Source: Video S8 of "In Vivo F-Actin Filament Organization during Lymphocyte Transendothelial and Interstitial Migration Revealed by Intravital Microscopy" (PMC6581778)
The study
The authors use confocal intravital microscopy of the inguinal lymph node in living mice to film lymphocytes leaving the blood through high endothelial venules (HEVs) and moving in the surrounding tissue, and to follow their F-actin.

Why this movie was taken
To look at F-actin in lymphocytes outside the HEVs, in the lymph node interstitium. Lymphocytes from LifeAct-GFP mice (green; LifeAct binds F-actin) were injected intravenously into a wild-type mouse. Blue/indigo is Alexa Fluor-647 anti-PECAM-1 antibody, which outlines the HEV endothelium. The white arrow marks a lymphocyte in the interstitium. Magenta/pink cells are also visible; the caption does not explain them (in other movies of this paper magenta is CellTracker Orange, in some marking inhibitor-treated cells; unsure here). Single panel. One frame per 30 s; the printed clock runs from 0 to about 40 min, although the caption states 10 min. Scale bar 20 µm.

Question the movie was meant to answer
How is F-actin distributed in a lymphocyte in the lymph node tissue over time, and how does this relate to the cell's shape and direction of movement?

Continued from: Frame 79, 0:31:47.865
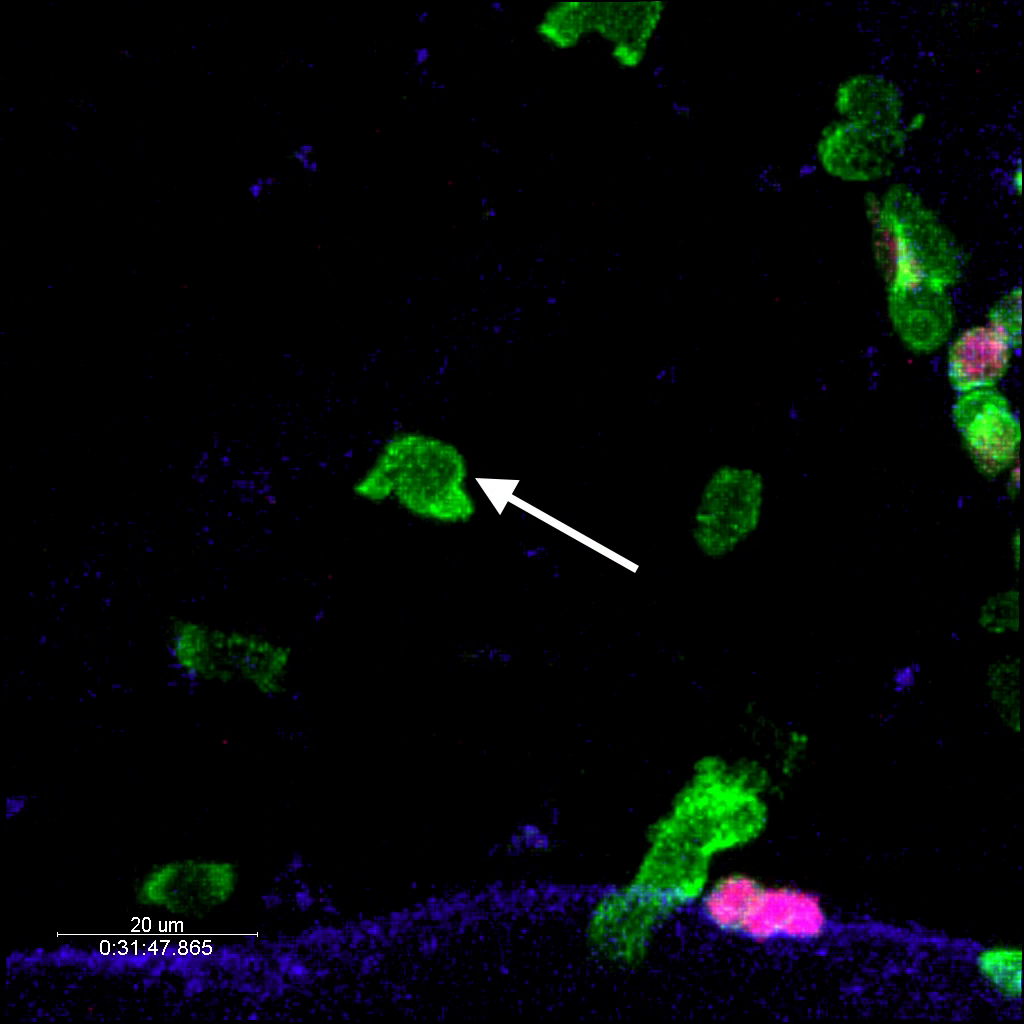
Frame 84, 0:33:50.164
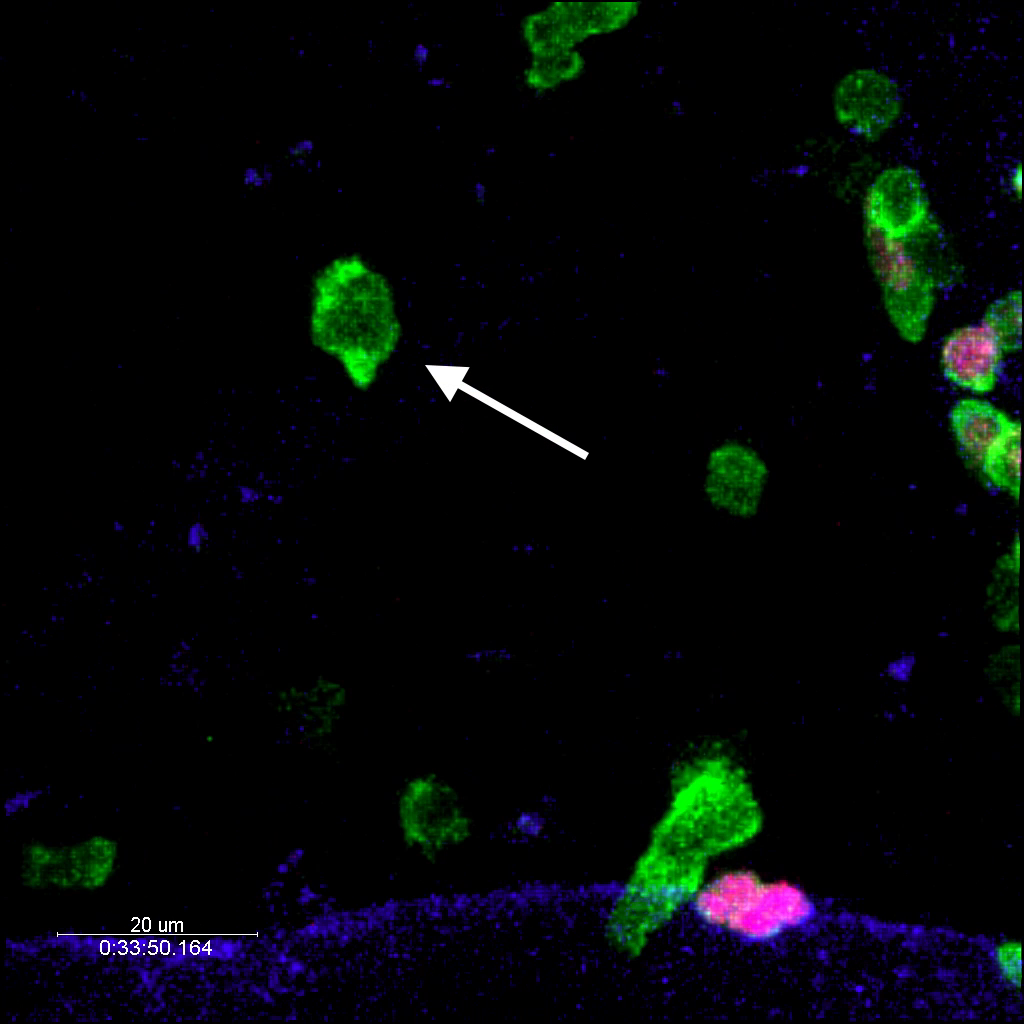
The arrowed lymphocyte turns sharply away from the venule and regains speed, covering about 17 µm (8 µm/min), with roughly half that distance in the last 50 s. The small point along the wall that I treated as its next front is abandoned. By 32:12 two LifeAct-rich lobes project away from the vessel, and F-actin gathers in a tapered rear. By 33:01 one narrow lobe leads, the other is only a side corner, and the cell spans about 14 µm with an intense rear. By 33:50 the body has rounded up ahead of a short, bright tail, with LifeAct also at the front. This order fits protrusion choosing the heading, then contraction, probably by myosin, bringing the body forward. A nearby lymphocyte advances only about 3 µm.

At the PECAM-1 wall, the LifeAct column briefly extends side lobes, then narrows again. Its vessel-side part thins but still overlaps the endothelium, consistent with slow withdrawal but not completed exit.

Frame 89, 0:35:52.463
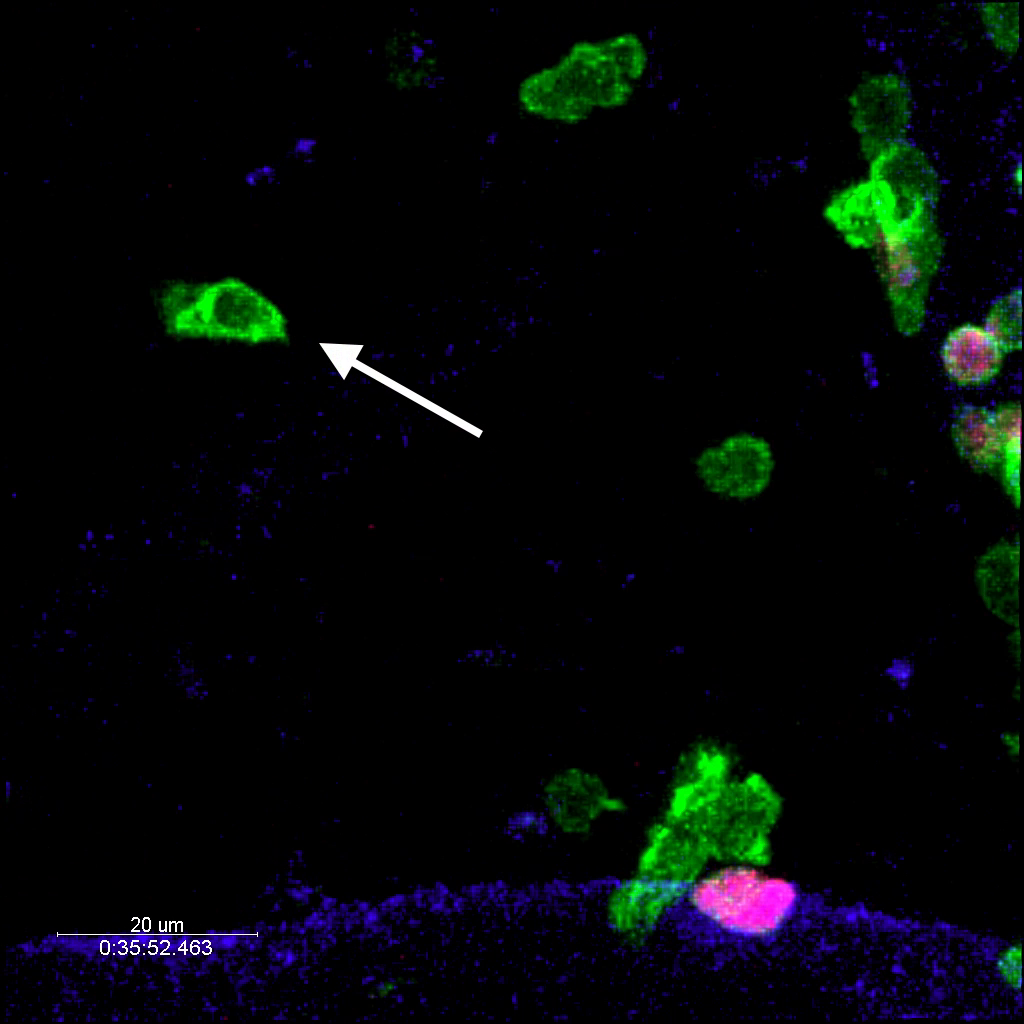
The arrowed lymphocyte turns again, from moving away from the venule to running parallel to its wall, covering about 13 µm (6-7 µm/min, approximate as images repeat). By 34:39 a narrow, LifeAct-rich front extends sideways and the old tail is absorbed, leaving a blunt rear. By 35:28 the rear has narrowed into an intense F-actin-rich uropod about 5 µm long, so the tail is rebuilt after the new front forms rather than simply carried around. A front tip then pointing away from the venule is soon abandoned. By 35:52 LifeAct outlines a round, probably nuclear zone, with a bright band between it and the front. This may be cortical actin at a fold or constriction; in dendritic cells under compression, an actin pool ahead of the nucleus pushes a path open [PMC12307229].

At the PECAM-1 wall, the column comes closest to leaving at 34:39, when its vessel-side part has shrunk to about 24 µm² and reaches only 4 µm inside. By 35:52 that part has lengthened to about 7 µm again while the tissue side forks into two lobes, so there is no release and two cells remain likely. An interstitial lymphocyte moves about 14 µm toward it behind a small LifeAct-rich tip. Beside the second vessel, a faint patch already on the tissue side brightens into a lymphocyte, more like one rising into focus than one emerging from the vessel.

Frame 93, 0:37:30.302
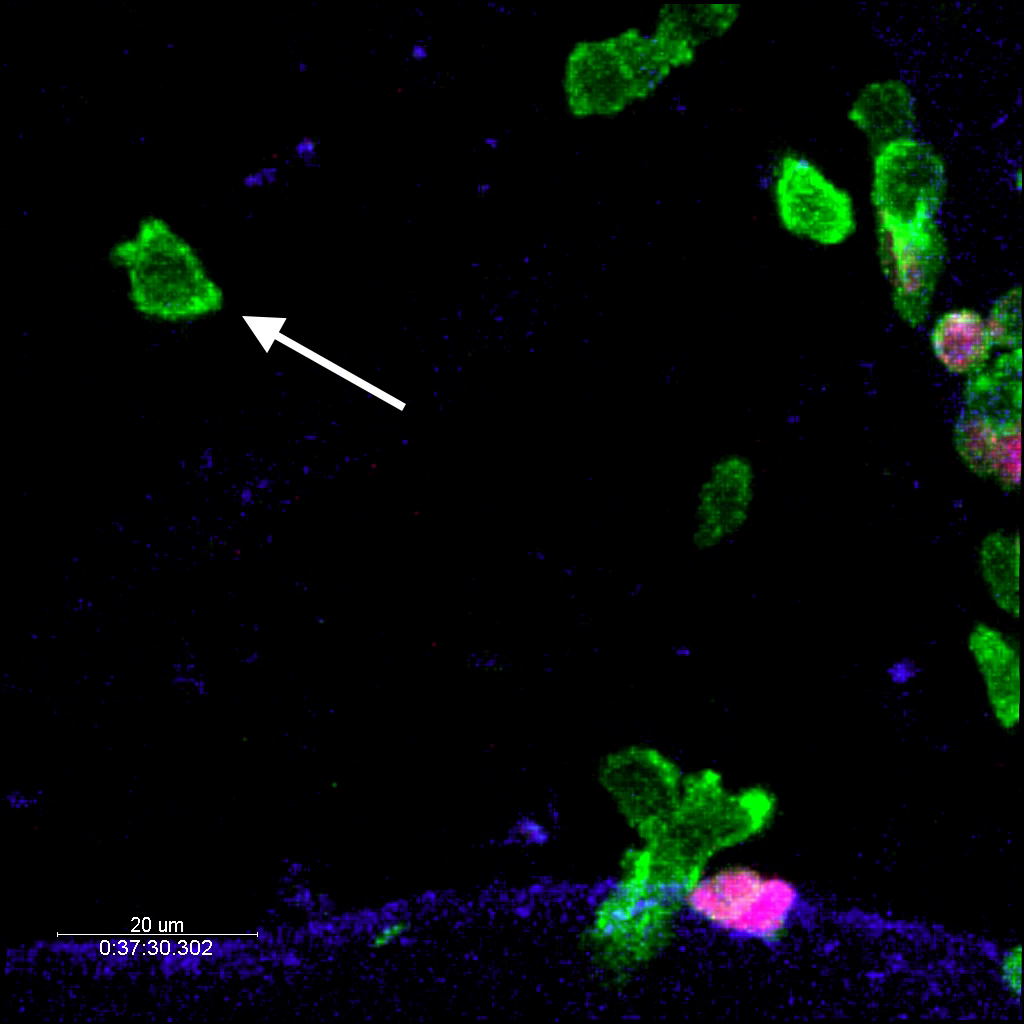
The arrowed lymphocyte brings its probable nuclear region forward before reopening its front. By 36:41 a dim-centred round body lies ahead of a narrow neck and an intensely LifeAct-positive tail. The bright F-actin band had been in front of this region, so the nucleus may have passed a constriction with contraction behind it, although actin could simply have reorganised. By 37:30 the tail is drawn in to a corner and two small front lobes appear. The cell has covered about 7 µm (4 µm/min), mostly early, veering away from the venule.

At the PECAM-1 wall, the approaching interstitial lymphocyte meets or overlaps the column, so the new rounded lobe there is probably this arrival rather than another emerging part. LifeAct also broadens on the vessel side, from about 37 to 68 µm², so the earlier thinning was not a steady exit.

Beside the second vessel, the bright lymphocyte separates by about 3 µm from a chain of overlapping lymphocytes, one of them carrying the second label, and moves into the tissue. It is thus a motile, separate cell that only overlapped the chain, and nothing shows it coming from the vessel.

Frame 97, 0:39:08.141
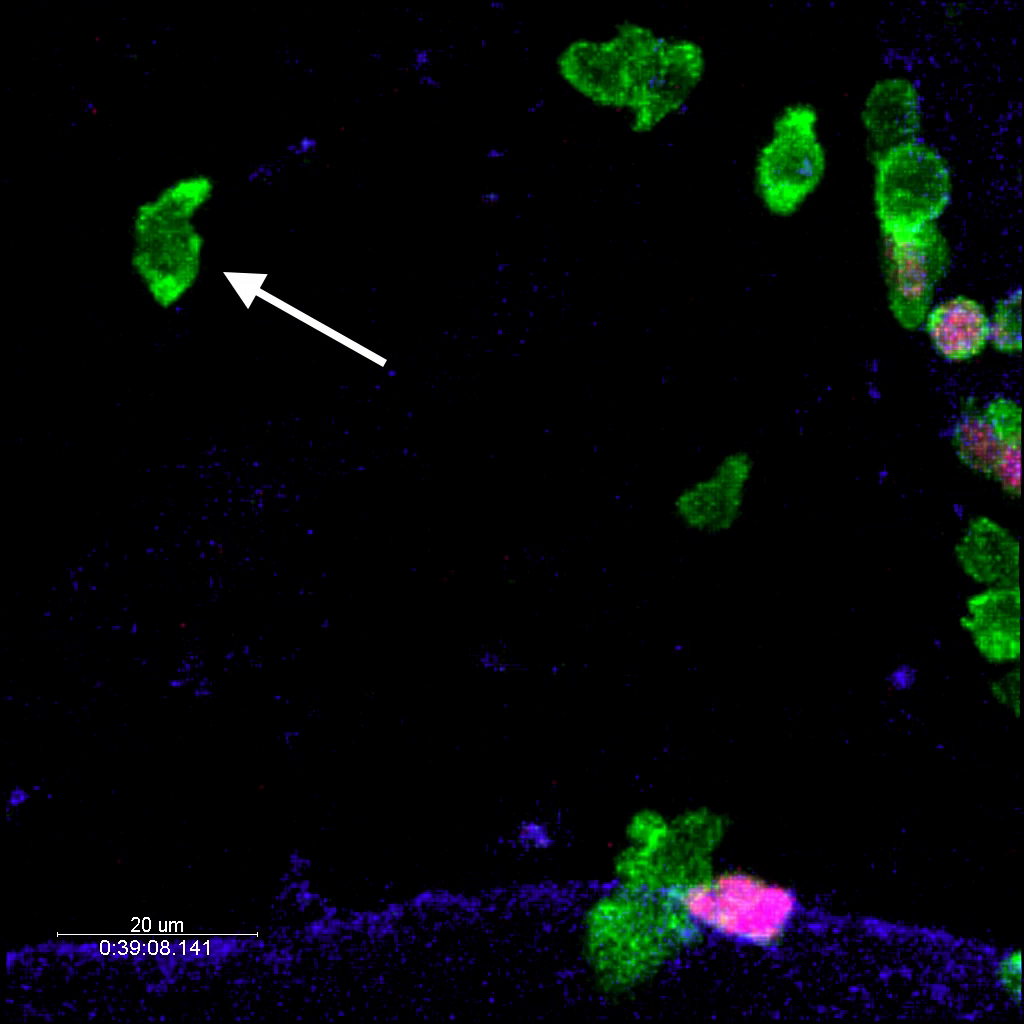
The arrowed lymphocyte takes up a new heading by reshaping rather than travelling. Its centre moves only about 3 µm (2 µm/min, approximate as images repeat). By 38:19 it has absorbed its rear corner and rounded up around a dim, probably nuclear, middle, with LifeAct most intense near the lobe that is then lost. By 39:08 it has instead pushed a LifeAct-rich arm about 6 µm from its other front side, away from the venule and hooked toward the second vessel. A new F-actin-rich rear sits opposite, in a cell about 13 µm long. So a bright cortical patch does not predict the winning front, and polarity is again rebuilt around a new protrusion.

At the PECAM-1 wall, the tissue-side LifeAct lobes withdraw by about 6 µm, while the vessel-side body grows from about 70 to 95 µm². If one cell spans the wall, it is drawing back toward the vessel; if two do, the vessel-side one is spreading. Crossing is therefore reversible or stalled here, if it is occurring; the rounded arriving lymphocyte may also have left focus.

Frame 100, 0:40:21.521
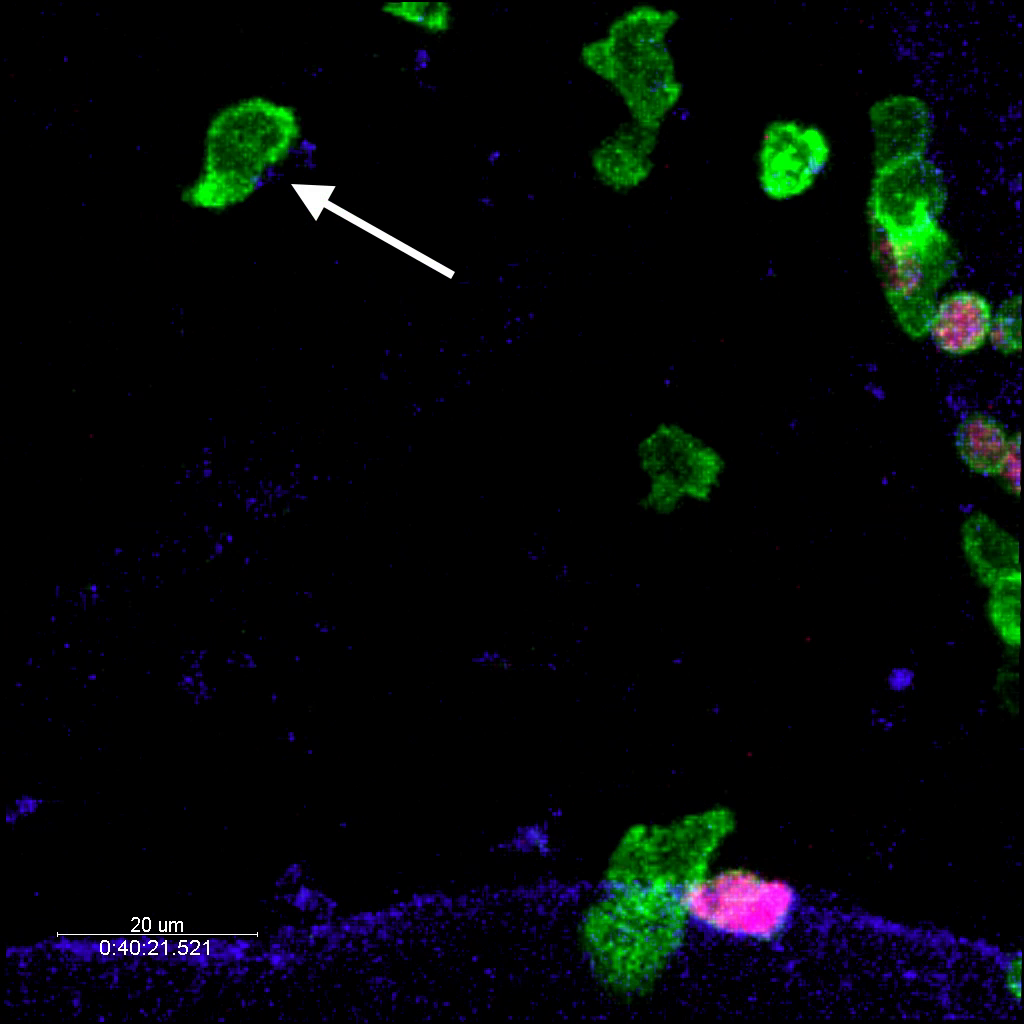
The arrowed lymphocyte commits to its newest front and crawls away from the venule, angled toward the second vessel. It covers about 11 µm (roughly 9 µm/min, approximate as an image repeats), so the preceding slow phase was a pause to repolarise. By 39:57 the hooked arm has widened into a leading part with a LifeAct-rich edge, while the body trails as a thick, F-actin-rich column. By 40:21 a dim, probably nuclear, region has moved into the swollen front, leaving a thin rim there and a short, intense uropod behind. This repeats the cell's recurring sequence: protrusion sets the heading, then rear contraction, probably by myosin, brings the body forward.

At the PECAM-1 wall, the tissue-side LifeAct lobes merge into one slanted arm that reaches no farther than before, about 6 µm, while the vessel-side body stays broad. Crossing therefore remains unproven and release does not occur. Another interstitial lymphocyte develops a rounded body joined by a narrow neck, either a constricted part of itself or a second cell.

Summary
Transferred lymphocytes patrol the lymph node interstitium by repeatedly rebuilding polarity: F-actin-rich protrusions test directions, then the body and LifeAct-rich rear are drawn after the winner, probably by myosin contraction. The arrowed cell starts about 15 µm outside the venule. It turns slowly through a forked front (to about 8:00), runs away from the venule and then toward the second vessel (8:00-15:00), and loops back (15:00-20:00). After crawling parallel to the wall, it stalls in a V shape (23:00-26:30), then moves off in bouts (27:00-40:21). It covers roughly 210 µm of path (5 µm/min on average) but ends only about 55 µm from its start. That mean lies near published lymph node speeds for B cells (5 µm/min) and below T cells (9 µm/min) [PMC9715433], but the cell type is unmarked. Pauses during front selection make this a meandering search; no guiding cue is visible.

Meanwhile, LifeAct cells gather at one stretch of the PECAM-1 wall. One flattens there, then backs off by 12:13. Protrusions pass the wall from about 16:42, form a column at 31:47, come nearest to release at 34:39, then draw back while the vessel-side part regrows; they still span the wall at 40:21. Crossing is suggested, but complete release was not seen.

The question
The movie answers this partly. F-actin forms a thin cortical rim around a dim, probably nuclear, middle, with changing enrichment at both poles. It is biased to the rear when the cell has just advanced: after the 30 steps longer than 3.5 µm, the rear quarter was clearly brighter than the front in 83% (median 1.35-fold), against about half of the shorter steps (1.1-fold). The narrow uropods at 13:02, 15:05, 18:45, 33:50 and 40:21 show this best. At turns, LifeAct-rich lobes appear at new fronts before the rear reorganises (17:31, 20:22, 39:08), sometimes competing (25:40). Shape alone says little about speed: forks occur in the stall at 25:40, but also just before rapid moves (7:44, 32:12). Nor does a bright patch or a narrow end alone predict direction: 5:42, 31:47 and 38:19 are exceptions. One tracked cell, a new image only about every 44 s, and no resolved filaments limit the answer.

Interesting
1. Rear F-actin comes and goes: it builds in the uropod, then fades after the body advances (21:11-22:25, 30:10-30:58), and is rebuilt after a turn (34:39-35:28). This could be pulsed contraction. Moderately sure of the pattern, unsure of the cause. Test with a myosin reporter, faster 3D imaging and acute myosin inhibition.

2. The probable nucleus lags behind competing fronts and later moves forward through waists (24:52-26:29, 35:52-36:41); at 35:52 a bright F-actin band lies just ahead of it. In dendritic cells, an actin pool there opens a path through tight surroundings [PMC12307229]. Lymphocytes may do the same. Low to moderate confidence, because the dim zone is only presumed nuclear. Test with a nuclear label plus stromal-fibre and host-cell labels.

3. LifeAct cells keep occupying and reversibly probing one wall site for over 20 minutes, while a compact second-label cell beside it scarcely moves. That cell has an even LifeAct ring, so it is a transferred lymphocyte that has not polarised, perhaps an inhibitor-treated one; a larger second-label cell nearby does crawl and change shape. In other work, T cells cross the endothelium in 1.5 min and B cells in 3 min on average, at shared hot spots, and then crawl under the outer sheath of reticular cells [PMC9715433]. The site here could be such a spot, with cells held in the wall or beneath the sheath. Confident of the persistence, unsure of crossing. Test with 3D tracking, reticular-cell and basement-membrane labelling, and dye-only versus inhibitor-treated controls.

